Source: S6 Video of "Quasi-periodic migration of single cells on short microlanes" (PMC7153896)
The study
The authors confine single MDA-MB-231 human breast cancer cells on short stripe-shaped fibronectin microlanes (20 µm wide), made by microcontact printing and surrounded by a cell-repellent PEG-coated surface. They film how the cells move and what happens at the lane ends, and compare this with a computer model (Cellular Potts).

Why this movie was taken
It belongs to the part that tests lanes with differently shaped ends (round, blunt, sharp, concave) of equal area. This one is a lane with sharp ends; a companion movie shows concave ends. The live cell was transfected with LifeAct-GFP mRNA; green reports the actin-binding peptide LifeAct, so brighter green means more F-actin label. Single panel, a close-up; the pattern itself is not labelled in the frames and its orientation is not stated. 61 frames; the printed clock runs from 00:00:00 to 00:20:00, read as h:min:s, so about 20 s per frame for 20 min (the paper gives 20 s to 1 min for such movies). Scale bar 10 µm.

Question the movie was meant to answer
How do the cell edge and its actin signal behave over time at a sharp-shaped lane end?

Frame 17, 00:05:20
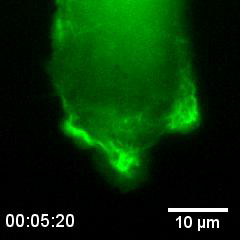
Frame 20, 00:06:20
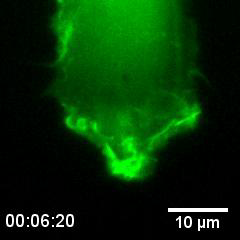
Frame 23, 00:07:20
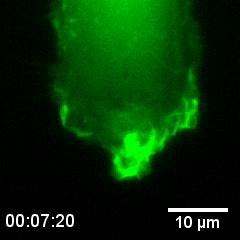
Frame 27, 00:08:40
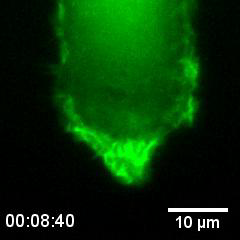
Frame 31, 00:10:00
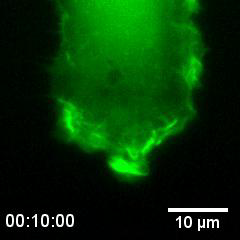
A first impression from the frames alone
Actin-poor membrane spreads first and F-actin fills or folds in afterwards, repeatedly. Faint, LifeAct-poor membrane goes beyond the previous edge by about 1-2.5 µm, and a dense actin edge or fold occupies the site one or a few frames later. Examples are the tip halo at 00:05:20 then actin at 00:05:40-00:06:20, the lobe at 00:10:40 then actin mesh at 00:11:20, the tip skirt at 00:15:20 then the U-shaped band at 00:15:40, and the skirt at 00:17:40 then refill at 00:18:00. In the usual lamellipodium model, branched actin is dense at the edge while the edge advances. The reversed order suggests thin sheets or blebs that spread over PEG, fail to adhere and fold back. It happens at the tip and both sides, so it looks like the general way this front fails to advance. The mechanism is inference, and weak early actin could be missed.

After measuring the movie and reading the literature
Cell front advances dim, then brightens with actin
In one cancer cell at a sharp-ended adhesive lane, the front was dimmer in actin label just after most of its large outward jumps (22 of 25) and usually brighter again 20 s later (20 of 25), but the newly reached ground itself seldom filled with dense actin and the cause is untested.

A migrating breast cancer cell must stop where its adhesive lane ends. The first reader saw faint sheets leave the front here and dense actin then fill or fold into them, and called this the general way the front fails to advance.

First, what speaks against it. The newly covered ground seldom becomes dense: none of 22 dim advances reaches typical rim brightness within three further frames, and only 7 of 25 regain their own earlier rim level one frame later. The lobe at 00:10:40 is withdrawn and the dense edge reappears where it was. Edges about to retreat show the same dimming, and the dimming weakens to 14 of 23 if the jumps are picked with a brighter contour.

What stands is narrower. In this single cell, 22 of 25 jumps of more than 1 um in 20 s leave an edge dimmer than a frame before, and in 20 of 25 the edge, wherever it then lies, is brighter in the next frame (87, 59, 93). A rim carried outward unchanged would have read 89. About 40% of each step is given back on average over a minute, so withdrawal is partial. The summed signal near the edge rises by about a third from before the jump to the frame after it, so more labelled actin is present there; some of that rise is the extension itself.

The timing leans the same way. After 29 larger advances of the faint outline, the dense outline moves out in the next frame in 18-19, in the same frame in 9-11. On the two sides of the tip the one-frame delay also appears as a correlation (0.3-0.5), but it rests on a handful of frames and is absent at the tip itself. In the one cell filmed at a concave end the outlines are most coupled in the same frame, but that cell makes few such jumps, so lane shape cannot be separated from cell state.

The source paper already reports transient actin protrusions onto the repellent surface that later retract; the figures and passages checked do not time actin against edge movement. Low Rac1 activity at peak protrusion speed is a published parallel, and protrusion over PEG gaps is known.

Delayed actin build-up is my leading reading at about 45%, ahead of passive flutter and focus or selection effects. Folding, blebbing and failed adhesion are untested: there is no membrane marker, side view, lane outline or faster sampling.

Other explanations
1. Passive flutter or ruffling: a thin sheet dims when spread and brightens when gathered or folded (about 30%). For: the same dip before retreats (14/19, 15/19), partial give-back, new ground mostly stays dim; summed signal unchanged at loosely defined skirts (p=0.20, 0.47). Against: summed signal rises at the 25 large jumps, and only 3 of 25 give back more than half in all three following frames.
2. Optical or selection effect (about 20%): far-out contours select soft-edged, possibly out-of-focus edges. For: dip weakens when jumps are chosen at contour 60 (14/23, p=0.20); 20-to-60 distance 1.3-2.2 um in haloes versus 0.4-0.8 um. Against: still 19/23 dimmer than still edges at contour 60; body sharpness does not drop specifically in halo frames.
3. Actin-free blebs (about 5%). For: dim first. Against: irregular skirts with signal, not round empty caps. Untested: needs a membrane marker.
Repeated frames excluded; saturation sits in the dense core.

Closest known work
Nearest: PMC7153896 (source, opened): transient protrusion onto PEG, then retraction. Left as new: dimming at the jump and actin about one frame behind, in one cell.
PMC7511357 (opened, passages): F-tractin cells protruding across PLL-PEG gaps, 30 s frames; same setting, about T-Plastin, no dim-first order in the passages read.
PMC8942371 (opened, passages): Rac1-GTP lowest at maximal protrusion speed and highest at maximal retraction speed, linked by the authors to sparse or dense edge F-actin, which they did not analyse; a parallel to dim-when-advancing.
PMC3914813 (opened, passages): model of transient lamellipodia with protrusion-retraction cycles; no PEG edge.
PMC2535565 (opened, passages): ruffling and withdrawal at new adhesions.
PMC13015326 (opened, passages): membrane stress and Arp2/3 density.
PMC3989058 (abstract only): bleb expansion.

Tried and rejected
My first reading, that the sheets usually withdraw and signal is only redistributed, was rejected: 9 of 25 give back more than half by the next frame, and local summed signal rises. My statement that the film is nearly time-symmetric is narrowed to the brightness dip only. General filling of new territory: rejected. Half-maximum skirt detection: 42% of edge points, 48 events, no before/after difference; too unspecific. Edge-band correlation at adjacent lags reflects a contour moving through blur; not used. Flank lag vanishes on the left at threshold 70 (0.01). Cannot be run on these data: membrane versus actin, height of the sheet, order within 20 s, position of the lane edge, more cells.

